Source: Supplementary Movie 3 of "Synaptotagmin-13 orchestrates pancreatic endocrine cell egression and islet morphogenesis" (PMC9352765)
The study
The authors ask what the vesicle-trafficking protein Synaptotagmin-13 (Syt13) does in endocrine cells of the developing mouse pancreas, comparing control and Syt13 knockout tissue.

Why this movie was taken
It is the control (described as WT) for a matching Syt13 knockout movie. Clusters of primary pancreatic cells from E14.5 mouse embryos, partly dissociated with trypsin, were grown as a 2D culture on thin Matrigel and filmed from one day after plating. The mice carry Ngn3-Cre and the membrane reporter mTmG: epithelial cells express Tomato (shown magenta), and cells of the Ngn3 endocrine lineage express GFP (green). Left: fluorescence. Right: the same field as segmented cell masks with hand-checked tracks; the colours appear to mark individual tracked cells, and the meaning of grey masks is not stated. The methods give about 15 min between images, varying slightly; the printed clock runs from 00:00 to 24:00 h. Scale bar 50 µm.

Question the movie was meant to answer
How do control endocrine-lineage cells behave over time in this culture, in shape, area and movement?

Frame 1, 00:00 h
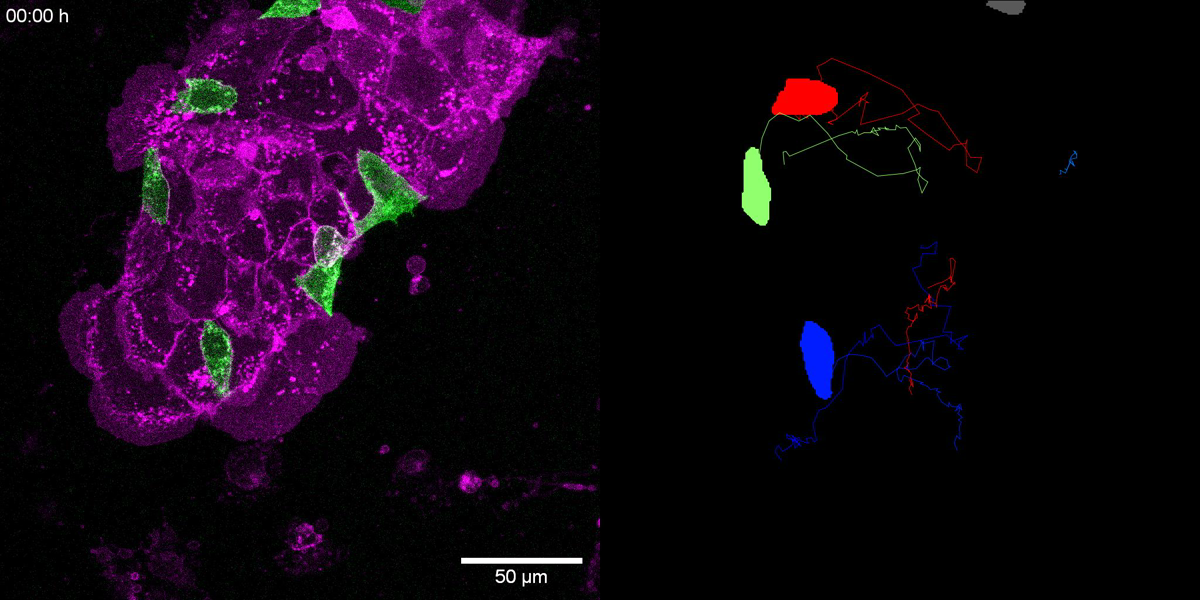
The developing pancreas makes its endocrine cells from an epithelium in which scattered progenitors switch on Ngn3, loosen from their neighbours and gather into islets. The older view is that they leave the epithelium before clustering; more recent work has them clustering as they exit or while still touching the duct (PMC7546031). Either route needs remodelling of membrane, adhesions and cytoskeleton, and a trafficking protein such as Syt13 could supply part of that. Here Ngn3-Cre permanently swaps membrane Tomato for membrane GFP, so GFP reports Ngn3 history rather than current Ngn3 expression. This control culture sets the baseline for how lineage cells change shape, area and position when Syt13 is intact.

One day after plating, the epithelial cells form a cohesive sheet, with Tomato-outlined contacts inside and broad, thin lamellae spread over Matrigel at the rim. Tomato-rich puncta probably include endocytic vesicles. The few GFP cells are mostly single and embedded among epithelial neighbours, several of them compact or elongated. Three cluster at an indented free edge: one is stretched and angular, with tapered arms and short protrusions onto bare matrix, suggesting traction and motility. Between the other two, a small rounded cell carries both reporters at its membrane, probably because it recombined recently and still holds old Tomato. The tracks already drawn presumably summarise later positions; this single frame shows no movement.

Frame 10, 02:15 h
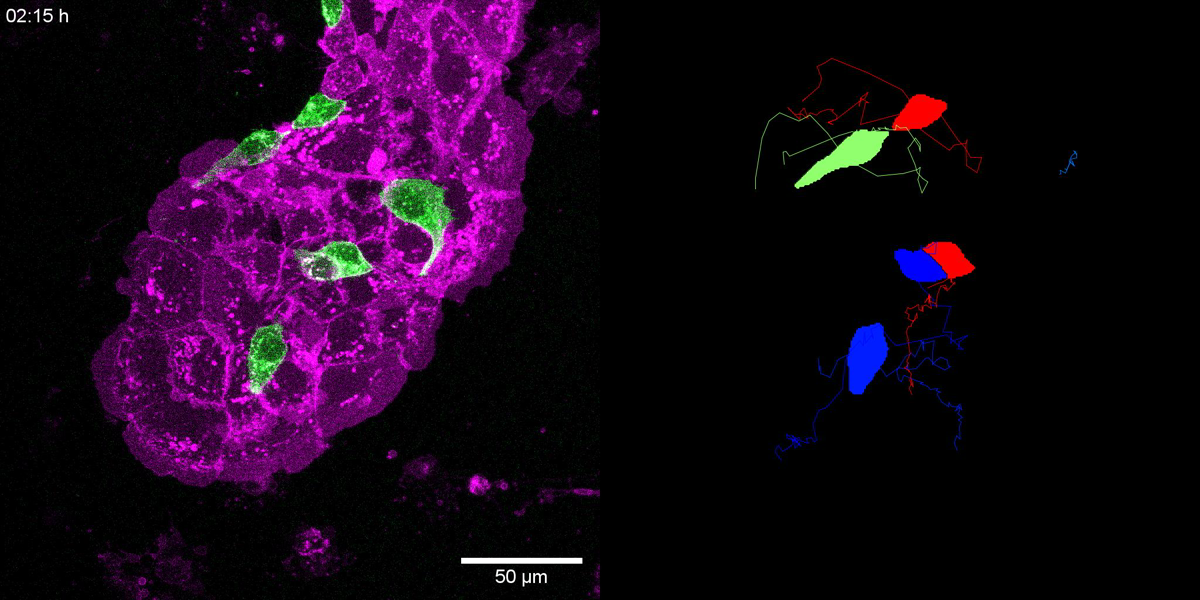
The epithelial sheet moves as a collective and carries its endocrine-lineage cells with it. Debris on the matrix stays put to within about 4 µm, so this is real tissue movement. Epithelial lamellae spread across the indented edge and largely close it by about 01:30, so the three lineage cells there end up inside the sheet; they have been enclosed rather than released. The large angular cell draws in its matrix-facing arms and becomes a teardrop with a curved tail, probably through local loss of adhesion and actomyosin contraction. The dual-reporter cell and its neighbour stay attached and change shape together.

The opposite margin caves inward, fastest after 01:00, and brings its two lineage cells together. They shift roughly 40–45 µm and touch by 01:15–01:45, when an arm of one meets the tip of the other; their bodies then draw apart and by 02:15 they lie end to end, joined only by a thin thread, one of them a spindle with a long tail. The upper cell moves about as far as the tissue beside it, so its travel is largely passive, whereas the spindle outruns its surroundings and probably remodels its own adhesions. The lower tracked cell moves only about 20 µm with its neighbours.

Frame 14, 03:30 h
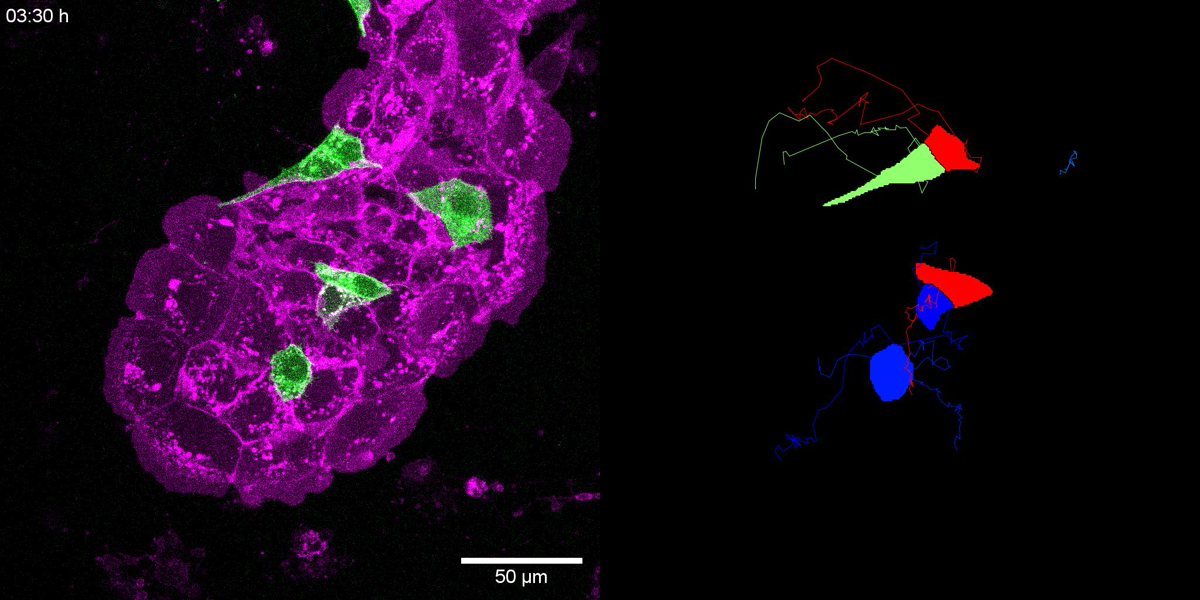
The lineage cells now remodel faster than the sheet drifts, and two of them build a broad contact. On the caved-in margin, the pair that was joined by a thread slides together: the bodies touch again by 02:30 and abut along a wide, flat interface by 03:30. They have moved about 20 and 25 µm, roughly twice as far as the epithelium beside them, so passive carriage is not enough. Cadherin adhesion could hold that junction, but nothing here labels it. The outer cell extends an arm along the free edge at 03:00, then withdraws it and sends a short arm into the epithelium. Its partner's body outruns its rear, drawing out a thin tail along the concave rim; a still-anchored trailing end or tension in that edge would both explain this.

Deeper in, the teardrop cell resorbs its curved tail and becomes broad and polygonal, so that tail was transient. The dual-reporter cell swings from beside its neighbour to beneath it without detaching, while that neighbour stretches into a wedge. The lower cell rounds up, with no sign of division, and moves only about 10 µm, as the sheet around it does. Passive carriage therefore explains its displacement better than it explains the margin pair's rearrangement.

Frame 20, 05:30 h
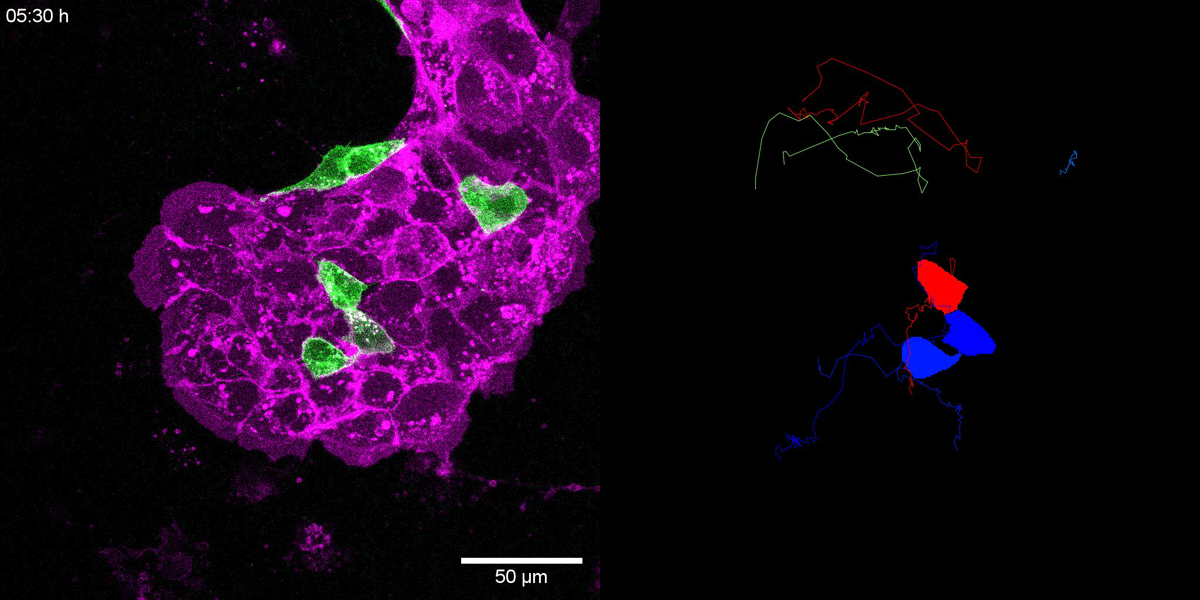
The lineage cells start to link up: the dual-reporter cell gives up its broad contact with the wedge-shaped neighbour and bridges to the lower cell. It lengthens away from that neighbour by 04:15, and the junction thins to a neck by 04:45. Meanwhile the lower cell elongates toward it, and the two touch at about 05:00–05:30. The dual-reporter cell moves about 20 µm while its old neighbour barely shifts the other way, so uniform carriage cannot explain this. Adhesion persisting at the neck while the far end crawls probably can, though local epithelial crowding may contribute. This resembles early endocrine clustering, but the contact may not last.

The sheet's lower-left margin pulls inward and its cells look more compact, which helps bring lineage cells together. Epithelium beside the margin pair withdraws, leaving the pair stretched but still joined along a deeper concave edge, plausibly under tension. Their masks disappear by 05:00, although both cells survive. The large inner cell draws out a thin tail, resorbs it by about 04:30, then turns angular again: another cycle of protrusion and retraction.

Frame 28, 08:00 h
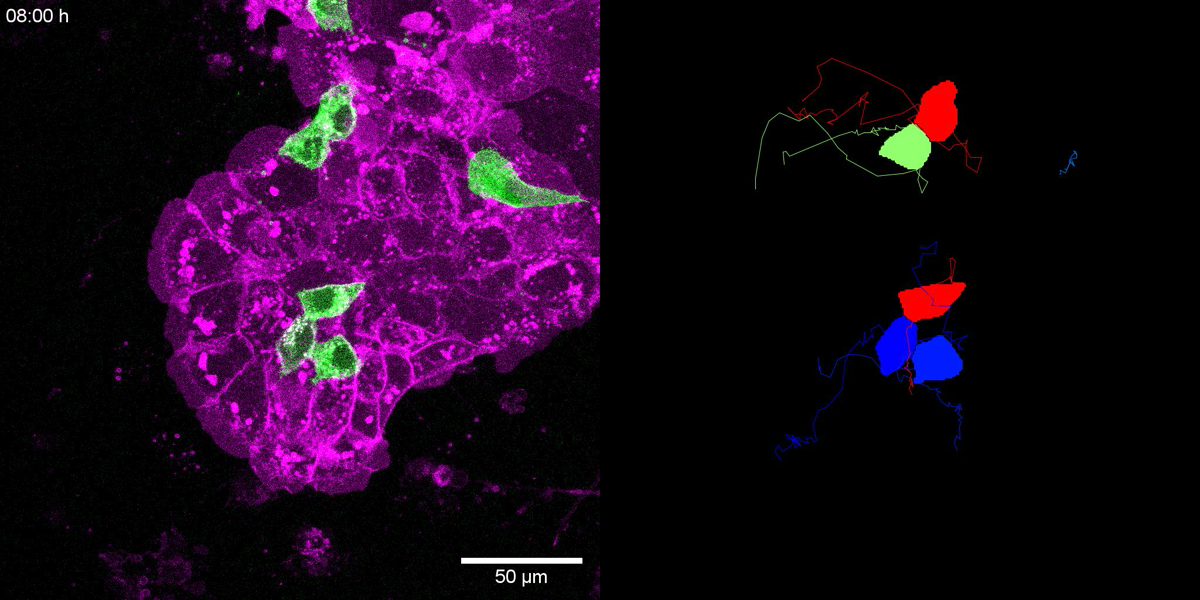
The lineage cells hold on to one another while trading places, so their adhesions are strong enough to keep a group together yet fluid enough to rearrange. The dual-reporter cell broadens its contact with the lower cell by 06:15, lies between both partners by 06:45, and ends on the opposite side of the lower cell by 08:00. It travels about 30 µm while its partners shift less than 10 µm, so drift with the sheet cannot explain this. Junction turnover with active crawling probably does. The trio has now stayed linked for over two hours, which strengthens the case for clustering.

The margin pair stays stretched until about 06:15, then shortens from roughly 65 to 45 µm by 08:00 as its trailing arm withdraws and epithelium advances around the concave edge; released tension or contraction would fit. The large inner cell curves, then extends a long process, its bulk switching ends between 07:30 and 08:00 with little net travel. Another GFP-positive cell enters from the upper tissue, so it need not be newly labelled.

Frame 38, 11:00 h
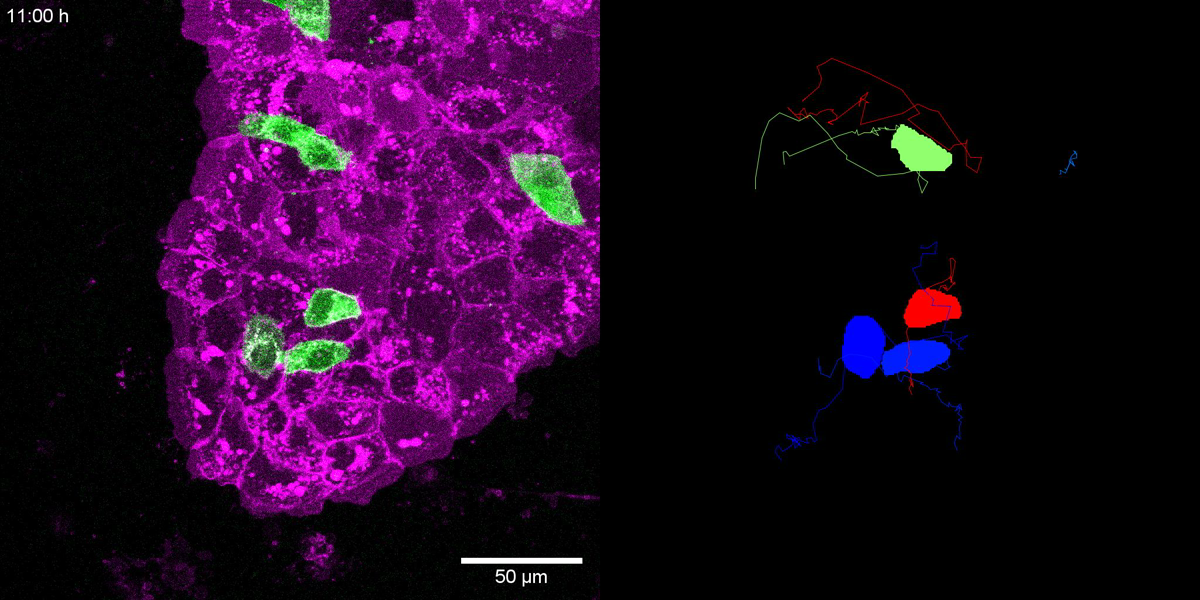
The lineage cells turn out to be sorting partners rather than building a permanent cluster: the trio gives way to a pair plus one separate cell. Around 08:45 the dual-reporter cell pushes a process between its two partners. All three then hold on through one narrow vertex until about 10:15, with Tomato-positive epithelium occupying the slit between the other two. By 10:30 the wedge cell has let go. It then becomes compact while the dual-reporter cell, now about 14 µm further outward, stays attached to the elongating lower cell. Adhesion probably yielded to pulling or to intruding epithelium, which weakens my earlier case for stable clustering.

The margin pair pivots by roughly a right angle without separating. Its cells overlap near 09:30, then stretch end to end by 10:15, the outer one reaching toward the edge. Epithelium meanwhile spreads past them, filling the concavity and enclosing the pair. The large inner cell retracts its long process and is broad and angular by 11:00.

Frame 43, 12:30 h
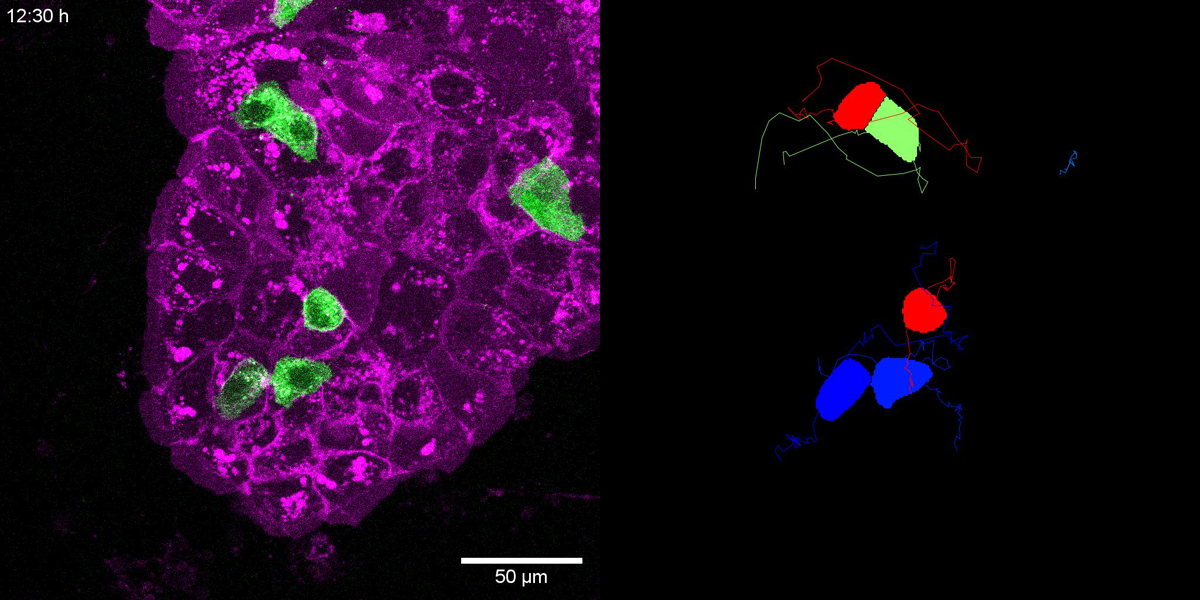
The dual-reporter cell crawls outward as a pair with the lower cell, while the former wedge cell stays behind, so their separation is widening. The dual-reporter cell narrows into a spindle by 11:45 with an end pointing away from the wedge cell. It pulls in the opposite arm between 12:00 and 12:15, a sequence that fits front extension followed by actomyosin-driven rear retraction. It travels about 20 µm and the lower cell about 10 µm; the rounded wedge cell barely moves. The nearby epithelial rim also advances roughly 10 µm over matrix, so carriage may explain part of this. The pair's junction thins almost to separation at 12:15 but still touches at 12:30, probably held by residual adhesion under tension.

The margin pair does the opposite. Its outer cell shortens from a strip to a compact body by 11:45 and the inner one follows outward, rebuilding a broad interface. The large inner cell reshapes with little net travel.

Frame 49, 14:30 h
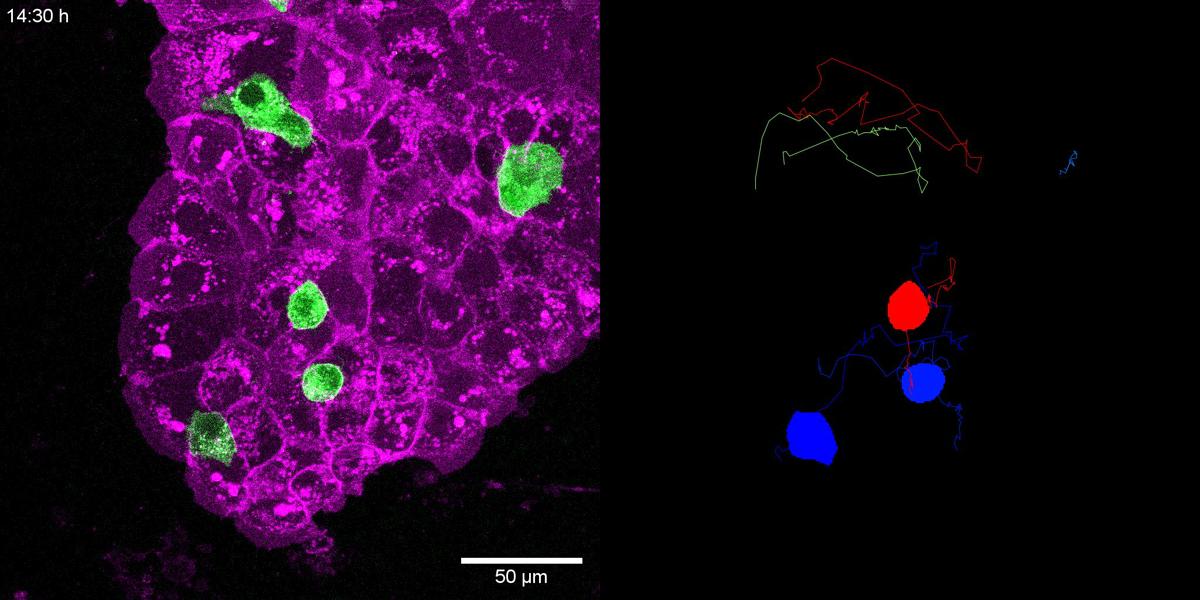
The dual-reporter cell crawls away from the lower cell and breaks their last link. Its body goes outward first, drawing the junction into a tether roughly 10 µm long at 13:00. By 13:15 this has thinned to a fine strand of about 15 µm that still reaches the lower cell. By 13:30 the cell has reabsorbed its tapered rear, leaving only a faint, beaded thread, and by 14:00 that is reduced to a few membrane dots. A residual adhesion under tension, with the rear contracting behind it, would give this sequence. The cell travels about 25 µm, mostly by 14:00, then pauses near the epithelial rim. Tissue around it moves about 4 µm on average, and up to about 10 µm near the rim, so most of the travel is its own. In zebrafish, clustering islet cells are likewise linked by narrow connections, but there these broaden as cells coalesce (PMC5818004); here the connection fails.

The lower cell rounds up and its projected area shrinks by about a quarter. It jumps about 6 µm the other way between 13:30 and 14:00, just as the thread disappears and while its surroundings barely move, so recoil or active contraction would both fit. The former trio is now three separate cells, so these contacts were transient.

The margin pair keeps its broad interface while its outer cell swings, then sends a process toward the free edge by 14:30. The large inner cell becomes compact, without visible division.

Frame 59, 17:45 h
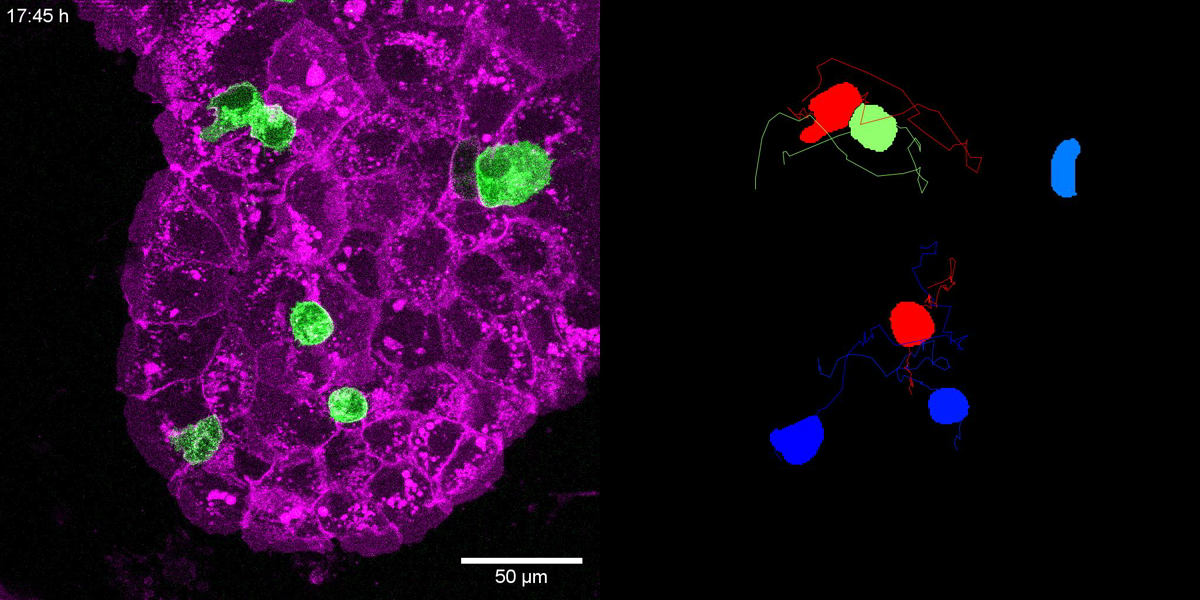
The lineage population gains a member: a cell lying against the large inner cell begins to show GFP. It is already there at 14:30 as a dark, Tomato-outlined profile with no GFP clearly above its surroundings. A faint GFP outline can be made out from about 16:00, is clear by 16:30–16:45 and brighter by 17:45, when the cell is also tracked by its own mask. The large neighbour's GFP stays constant meanwhile, and no division is seen. Recent Ngn3-Cre recombination, with GFP building up on a membrane that still holds Tomato, is the likeliest reading, and a pre-existing separate outline argues against an extension of the large cell; some change of focus cannot be excluded.

The former trio does not re-form. The rounded lower cell moves about 14 µm outward, the wedge cell about 7 µm the same way, widening their gap slightly. Epithelium around them moves about 10 and 6 µm the same way and fills the concave lower-right margin by up to roughly 20 µm, so the sheet carries both. The dual-reporter cell shifts only about 5 µm but reshapes and extends a short process rimward.

The margin pair remains adherent: it lengthens by 15:15, rebuilds a broad oblique interface by 16:00, then its inner cell rounds while the outer bends and keeps a foot toward the edge.

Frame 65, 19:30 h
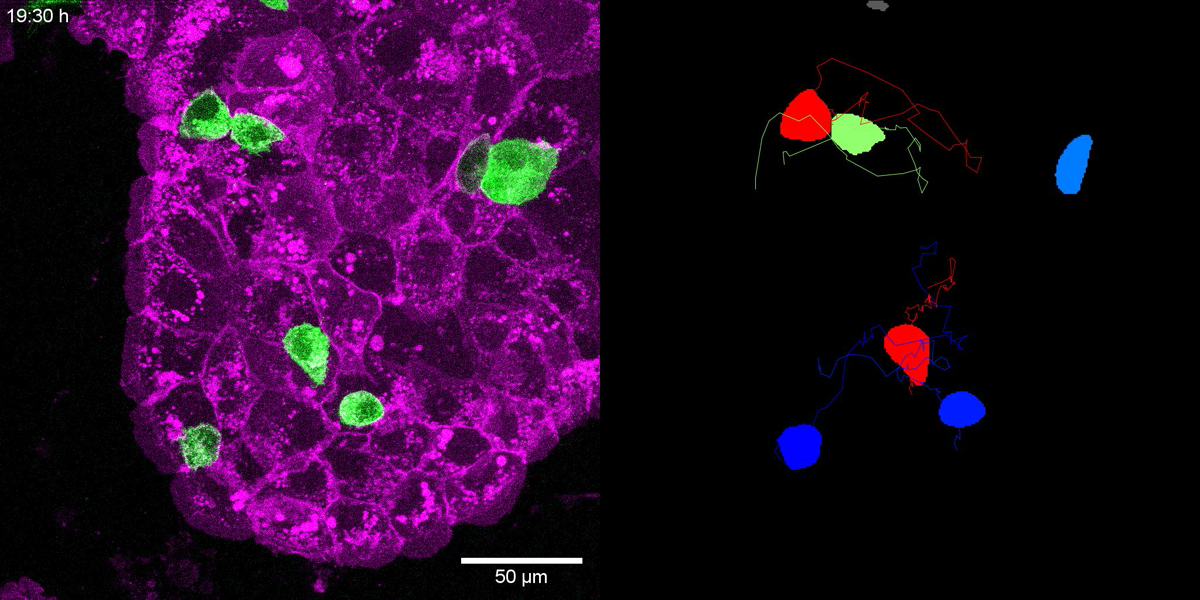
The wedge cell reactivates after hours of rounding: it polarises back toward the lower cell it let go of at about 10:30. It stays nearly round until 18:30, then draws out a tip by 19:00 that lengthens into a teardrop by 19:30, its centre shifting about 11 µm. Surrounding epithelium moves only about 2–3 µm and the lower cell about 5 µm aside, so this is not carriage, and the gap between the two cells halves from roughly 20 to 10 µm. A renewed actin-driven protrusion is likely, but squeezing by epithelium would look similar, and no contact forms. The dual-reporter cell, meanwhile, withdraws its rimward process and rounds up with little travel.

The outer cell of the margin pair draws its body toward the rim and absorbs its foot, moving about 10 µm. Its partner follows more slowly, so their interface narrows to a neck. Epithelium there also advances, by about 8–9 µm, so carriage contributes.

The dim cell's GFP more than doubles while its Tomato rises only by about a quarter, and its outline carries both reporters. A mere focus change should brighten both alike, so this favours a separate, recently recombined cell that is still accumulating GFP.

